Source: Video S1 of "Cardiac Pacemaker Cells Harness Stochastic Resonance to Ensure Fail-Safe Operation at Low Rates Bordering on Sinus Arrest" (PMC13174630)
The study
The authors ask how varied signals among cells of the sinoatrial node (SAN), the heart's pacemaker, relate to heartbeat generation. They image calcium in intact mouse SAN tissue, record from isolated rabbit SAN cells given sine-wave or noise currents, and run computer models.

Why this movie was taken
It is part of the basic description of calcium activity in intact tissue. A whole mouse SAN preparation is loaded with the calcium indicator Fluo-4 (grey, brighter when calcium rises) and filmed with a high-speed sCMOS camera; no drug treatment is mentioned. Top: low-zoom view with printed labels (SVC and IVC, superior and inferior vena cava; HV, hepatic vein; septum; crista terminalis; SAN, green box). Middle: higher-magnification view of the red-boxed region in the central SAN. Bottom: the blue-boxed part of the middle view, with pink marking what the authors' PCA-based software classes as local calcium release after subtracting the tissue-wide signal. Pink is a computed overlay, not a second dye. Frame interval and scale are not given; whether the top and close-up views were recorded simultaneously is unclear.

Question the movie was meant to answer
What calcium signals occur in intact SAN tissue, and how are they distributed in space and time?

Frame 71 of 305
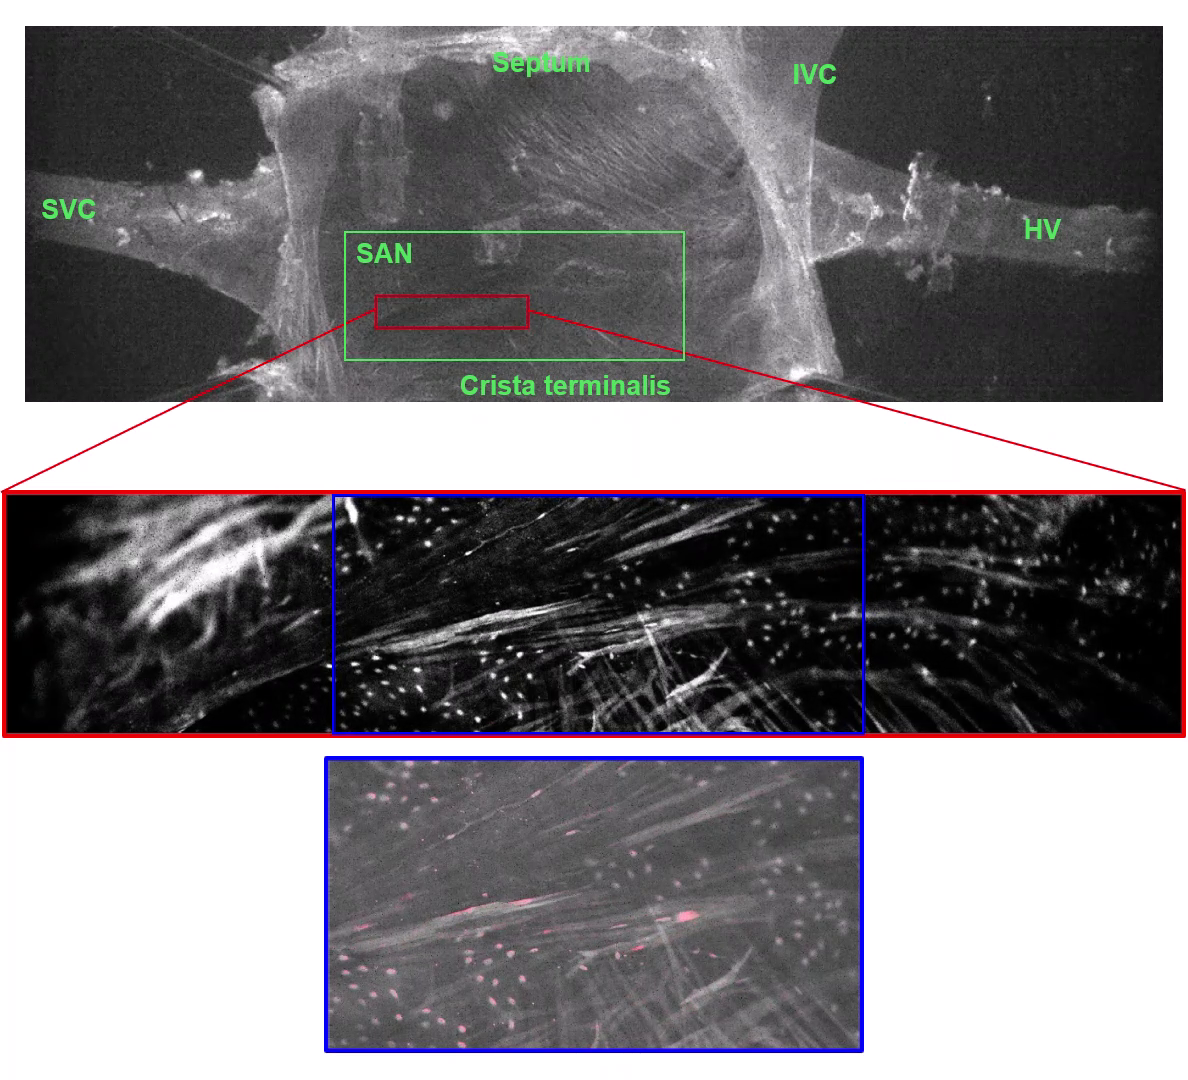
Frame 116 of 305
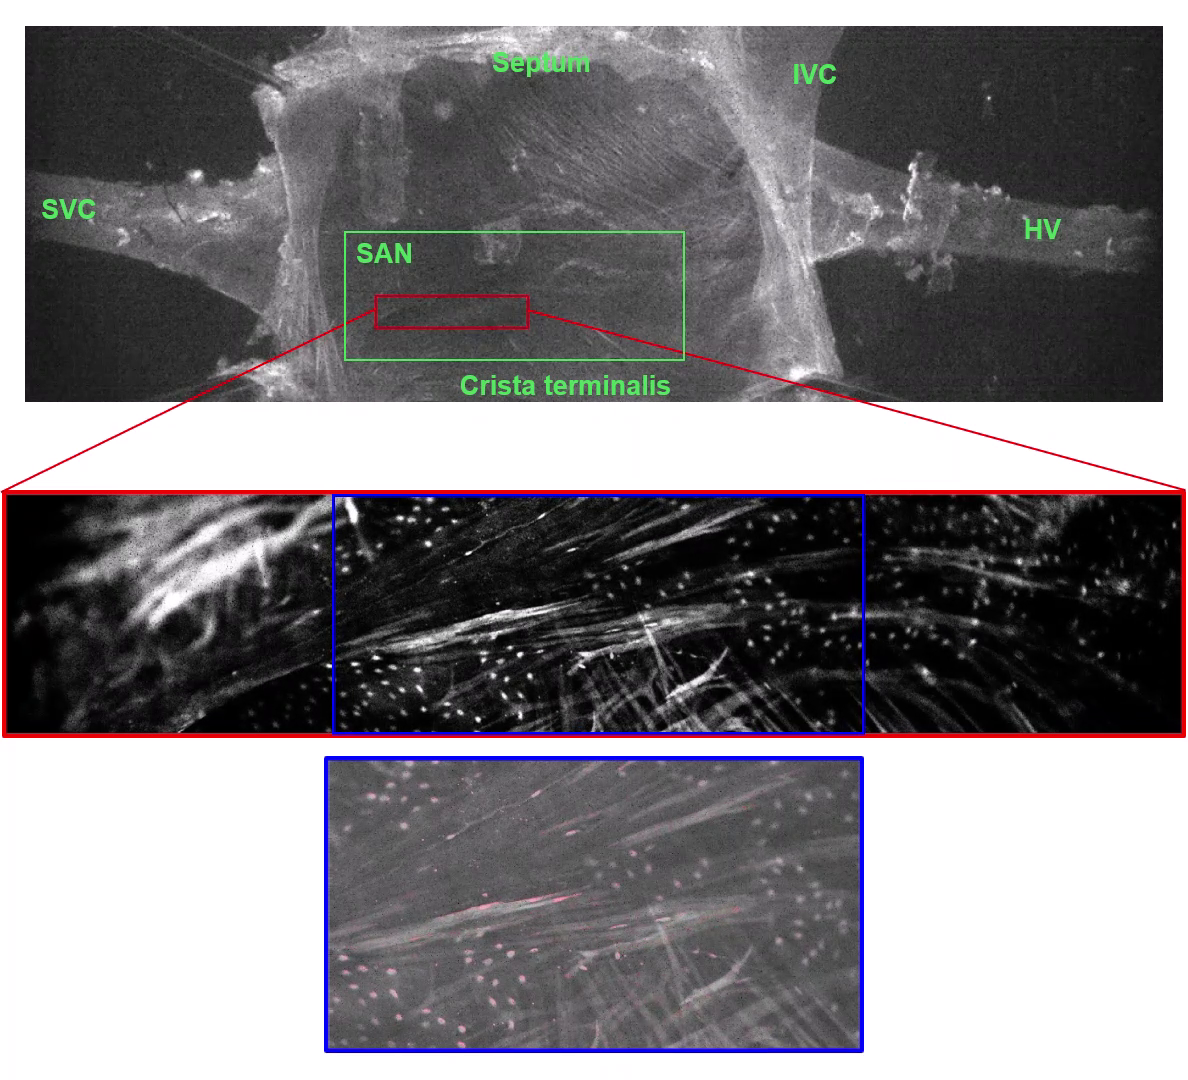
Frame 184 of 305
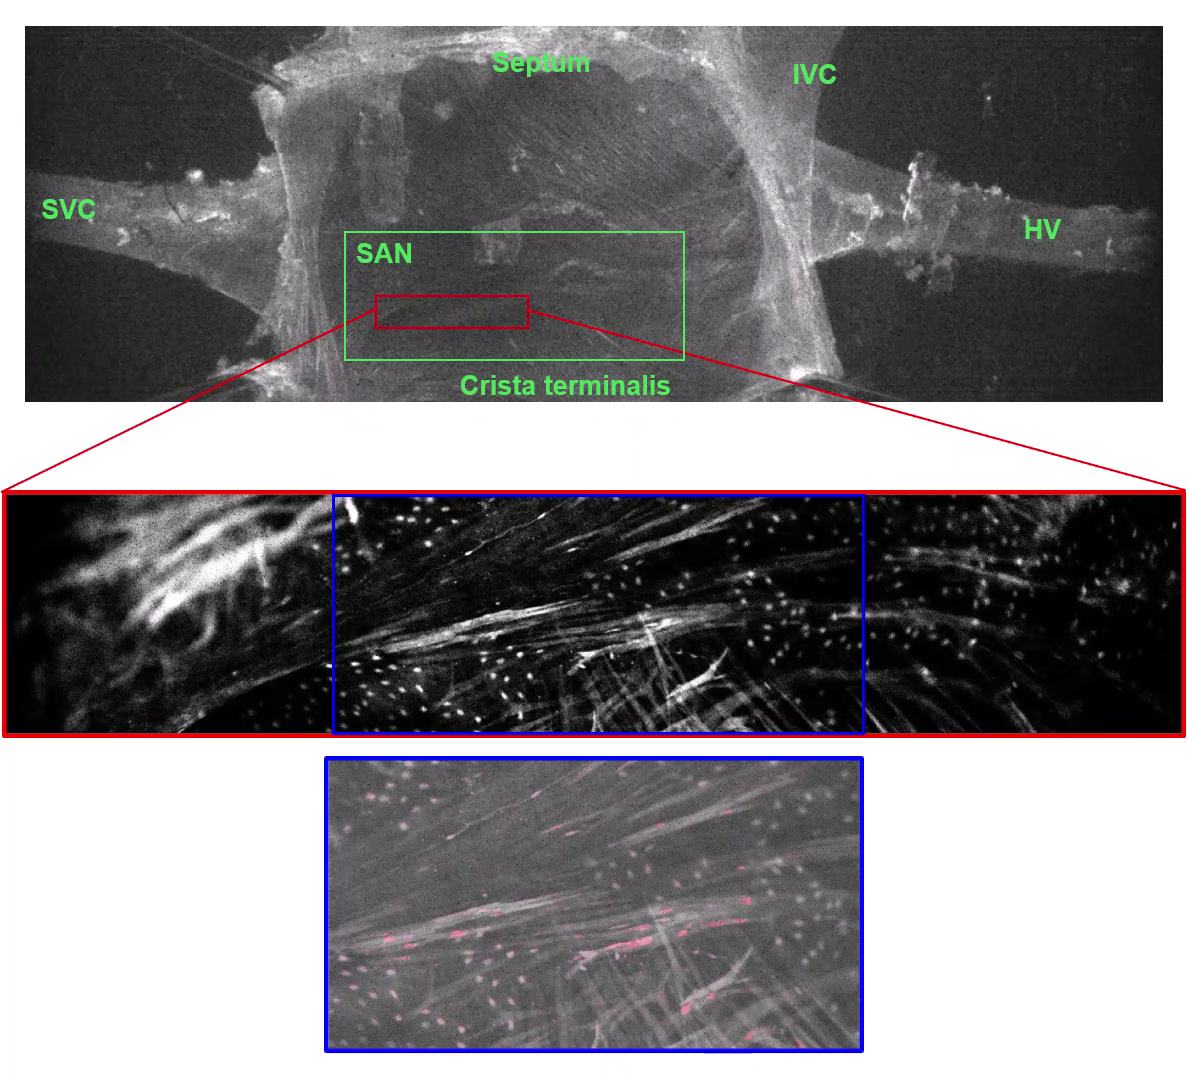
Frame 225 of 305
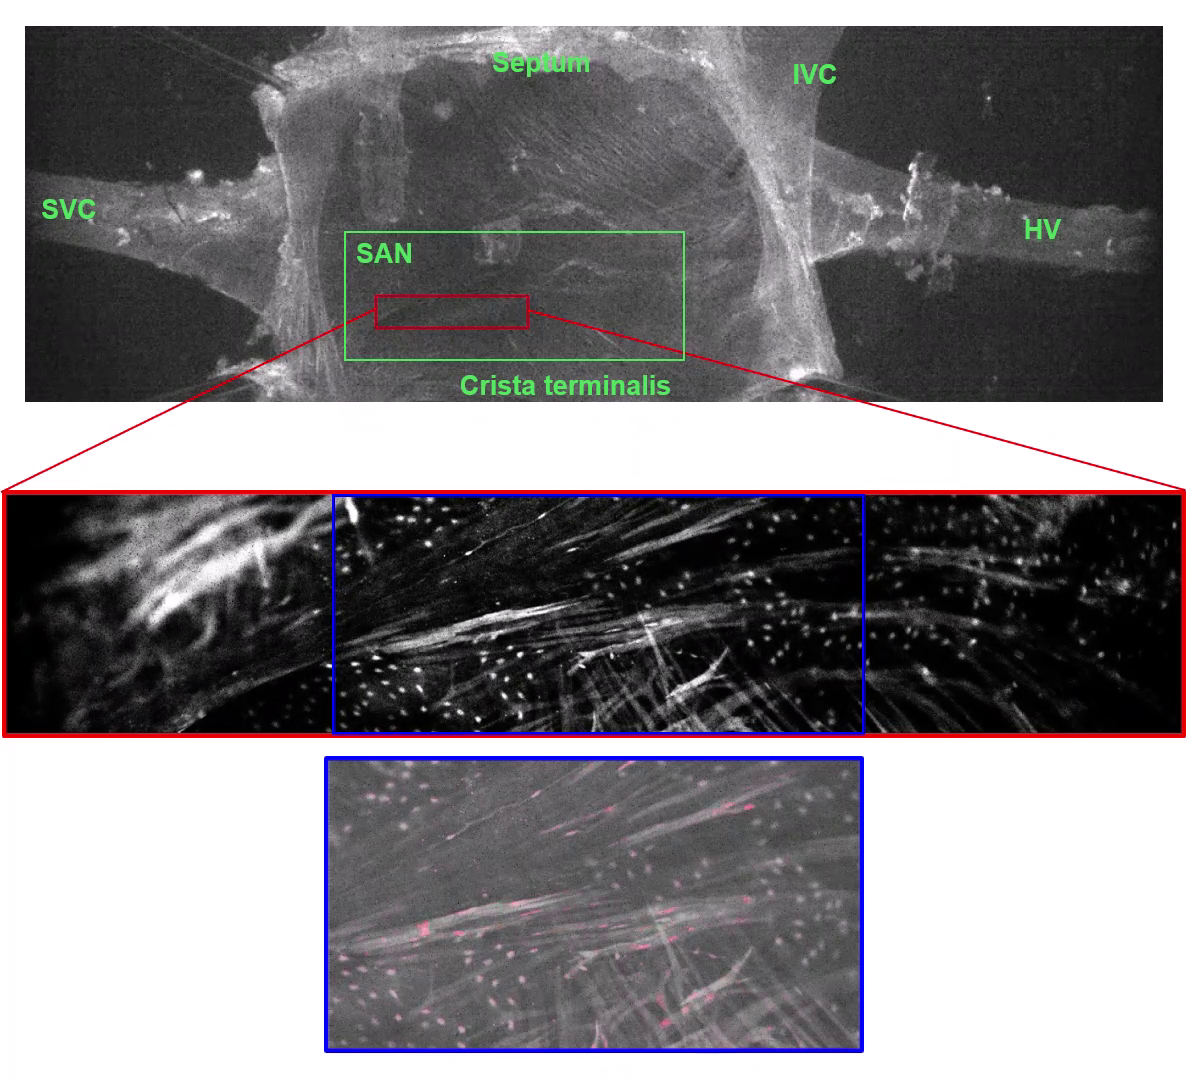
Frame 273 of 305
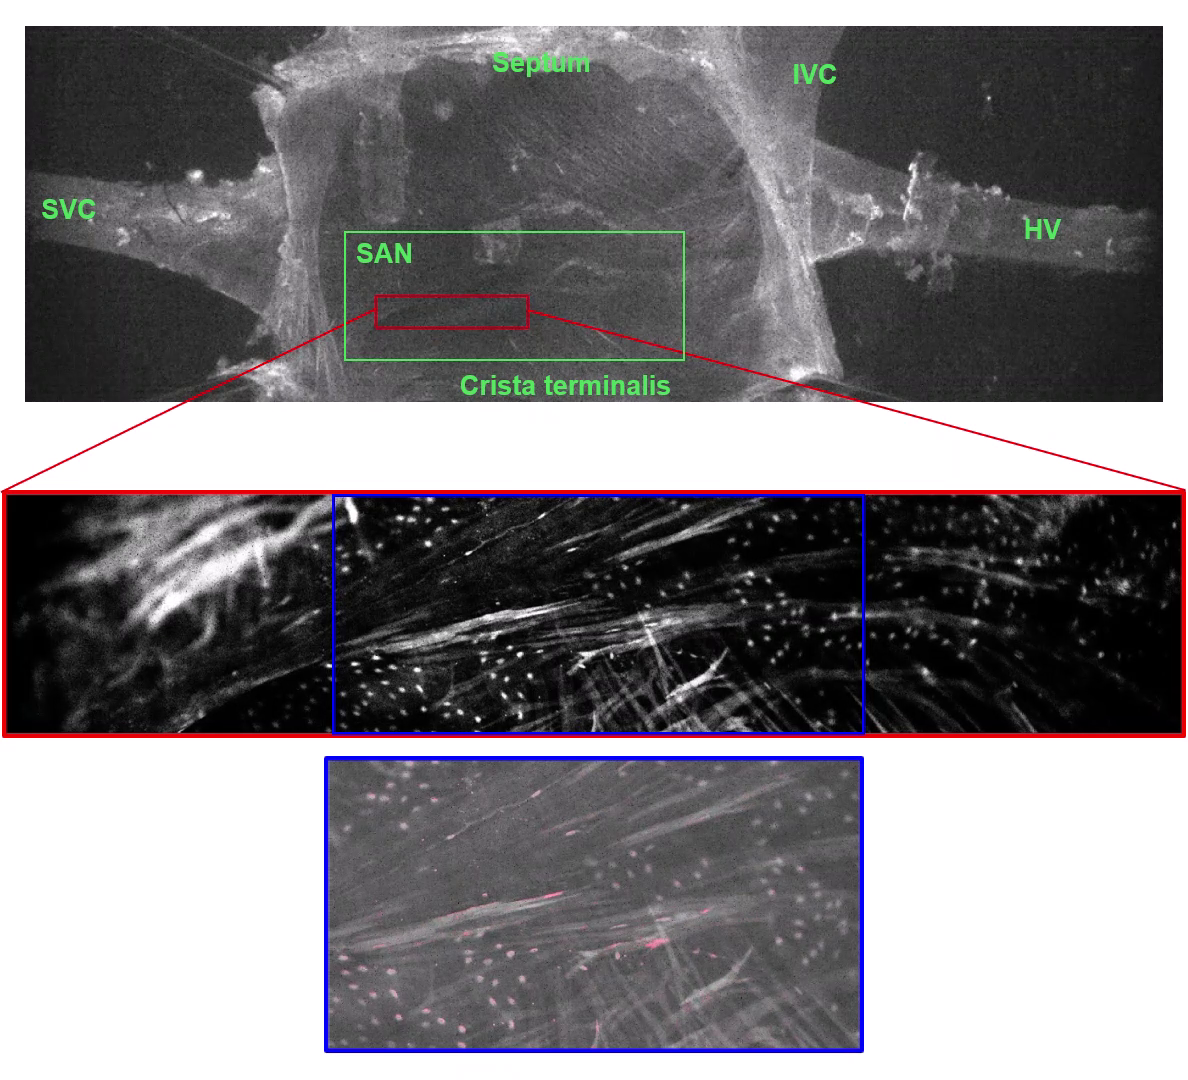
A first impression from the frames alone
Neighbouring lengths of one nodal strand alternate strong and weak calcium transients in opposite phase. One segment has large transients on the beats near frames 46, 90, 136, 181 and 225 and less than half that rise on the beats between. The adjoining segment toward the superior caval vein does the opposite. Opposite phase in the same strand argues against bleaching, global focus change or exposure. The low-zoom kymograph shows no matching strong-weak alternation in septal muscle, although that view is not time-aligned. Calcium alternans is well known in other heart muscle. In-strand antiphase alternation in a regularly beating node with no drug mentioned is not covered by the background. The cause is inferred: incomplete store or ryanodine receptor recovery, or a cell fully excited only every second beat.

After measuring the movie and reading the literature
Neighbouring pacemaker patches brighten on opposite heartbeats
In one strand of spontaneously beating mouse pacemaker tissue, two touching patches each give a large calcium signal only on every second heartbeat, one on odd beats and the other on even beats, on all 13 beats measured.

First, what cannot be tested: there is no voltage record, no cell outline and no full-rate raw file, so the cause stays open.

The observation itself is real. In the close-up of a spontaneously beating mouse sinoatrial node, two touching stretches of one strand respond to opposite heartbeats. After correcting for motion, the stretch nearer the superior vena cava rises by 114-150 units on odd beats and 42-61 on even beats. Its neighbour rises by 50-68 and 166-192. The ranges never overlap in 13 of 13 beats, and the next stretch along does not alternate. The border is fixed, resting brightness is unchanged, and the tissue's beat interval does not alternate. A panel played at another rate shows the same pair, though it is probably the same recording.

How common is it? In this field there are 29 even-beat and 45 odd-beat patches, and 10 of the 29 touch an opposite partner. Patches of both phases appear in four of five other tissues tested, far above shuffled beat order, but there only 2 of 39 even-beat patches touch an opposite partner. So alternation repeats; touching antiphase partners hardly do, at lower resolution. Other evidence also limits the claim: the low-zoom view shows nothing, one looser test barely beat chance, one shuffle in a check matched the real value, and some far-left hits are motion.

What causes it? Surrounding tissue also brightens a little on each beat, so the weak response may be mostly stray light and the stretch may be nearly silent every second beat. The rise is simultaneous along each stretch, which speaks against a slow travelling wave here. Either calcium release recovers only every second beat, or a weakly coupled cell fires only every second beat. The stretches are short enough to be parts of one cell. The first reader named both causes, and these data do not choose.

The paper partly contains this. It describes low-frequency local signals as noise, and its method removes the tissue-wide signal and marks the rest. That mask flags the second stretch on all seven strong beats and once in seven weak ones, so an orderly pattern is being displayed as local release. Much other sub-beat activity is not half-rate, so this does not overturn the paper's idea of noise. I found no mention of alternans or two-to-one locking in the passages read. Regions alternating out of phase are known inside paced atrial cells, and nodal cells with differing rhythms are known. The most relevant earlier tissue study could not be opened. This is a new case of a known kind.

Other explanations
1. Motion or focus: against - effect survives motion correction, wide bands, unchanged baseline. ~3% for this strand; real for far-left hits.
2. Playback, compression or aliasing: for - traces are piecewise linear and panels are not time-aligned. Against - it would affect neighbouring pixels alike; the panel played at another rate shows the same pair; no two-beat looping in the close-up. Raw full-rate data were not available. ~2%.
3. Slow propagating wave at half rate (the authors' label for low-frequency signals): against, here - half-rise differs by <0.4 frame along A and B on strong beats; a ~100 um/s wave would be slower if the beat is ~0.1-0.15 s (S1 frame rate unknown, so this is inference). Not excluded in other patches.
4. Global alternation: against - opposite phases coexist, C is steady, cycle lengths do not alternate.
5. Irregular low-frequency noise: against here (13 of 13). For elsewhere - among the strongest sub-beat pixels, about 45% (S1), 39% (S2), 63% (S3 SAN1) and 55% (S3 SAN2) are not at half rate (from a check histograms).

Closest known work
Nearest opened: PMC9855423 (passages) - paced isolated rabbit atrial cells; states from earlier work that atrial Ca alternans is subcellularly inhomogeneous, with regions that alternate out of phase. Same: antiphase neighbouring regions. Differs: atrial, paced, single cells. Left as new: the pattern in intact, spontaneously beating nodal tissue.
PMC13174630 (source, passages and Figures 1, S1): same tissue and movie; labelled local release or slow waves.
PMC9780451 (passages): SAN cells with different rates and rhythms or non-firing; model in which weak coupling gives 'alternations'. No measured antiphase neighbours in passages read.
PMC7641277 (passages): firing and non-firing SAN cells, long silent periods, not beat-by-beat.
PMC10150214 and PMC8259512 (keyword reads): no alternans, every-other-beat or 2:1 passage.
PMC3877395, PMC5655020 (abstracts only): discordant alternans in a model and in paced ventricle.
PMC9665107 (Bychkov 2020, could not be opened): most likely place for a prior report.

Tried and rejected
Motion, bleaching, global alternation and two-beat looping as causes for this strand. Far-left half-rate signal near (25,616) and the strip near (360,534) removed as possible motion. Dropped from the claim: that in-strand antiphase is general (2 of 39 patches elsewhere), and that the paper's noise as a whole is period-2 (39-63% of strong sub-beat pixels are not). The looser S1 test and the bottom-panel global excess are too close to their nulls to rely on. First motion registration crashed and was redone.

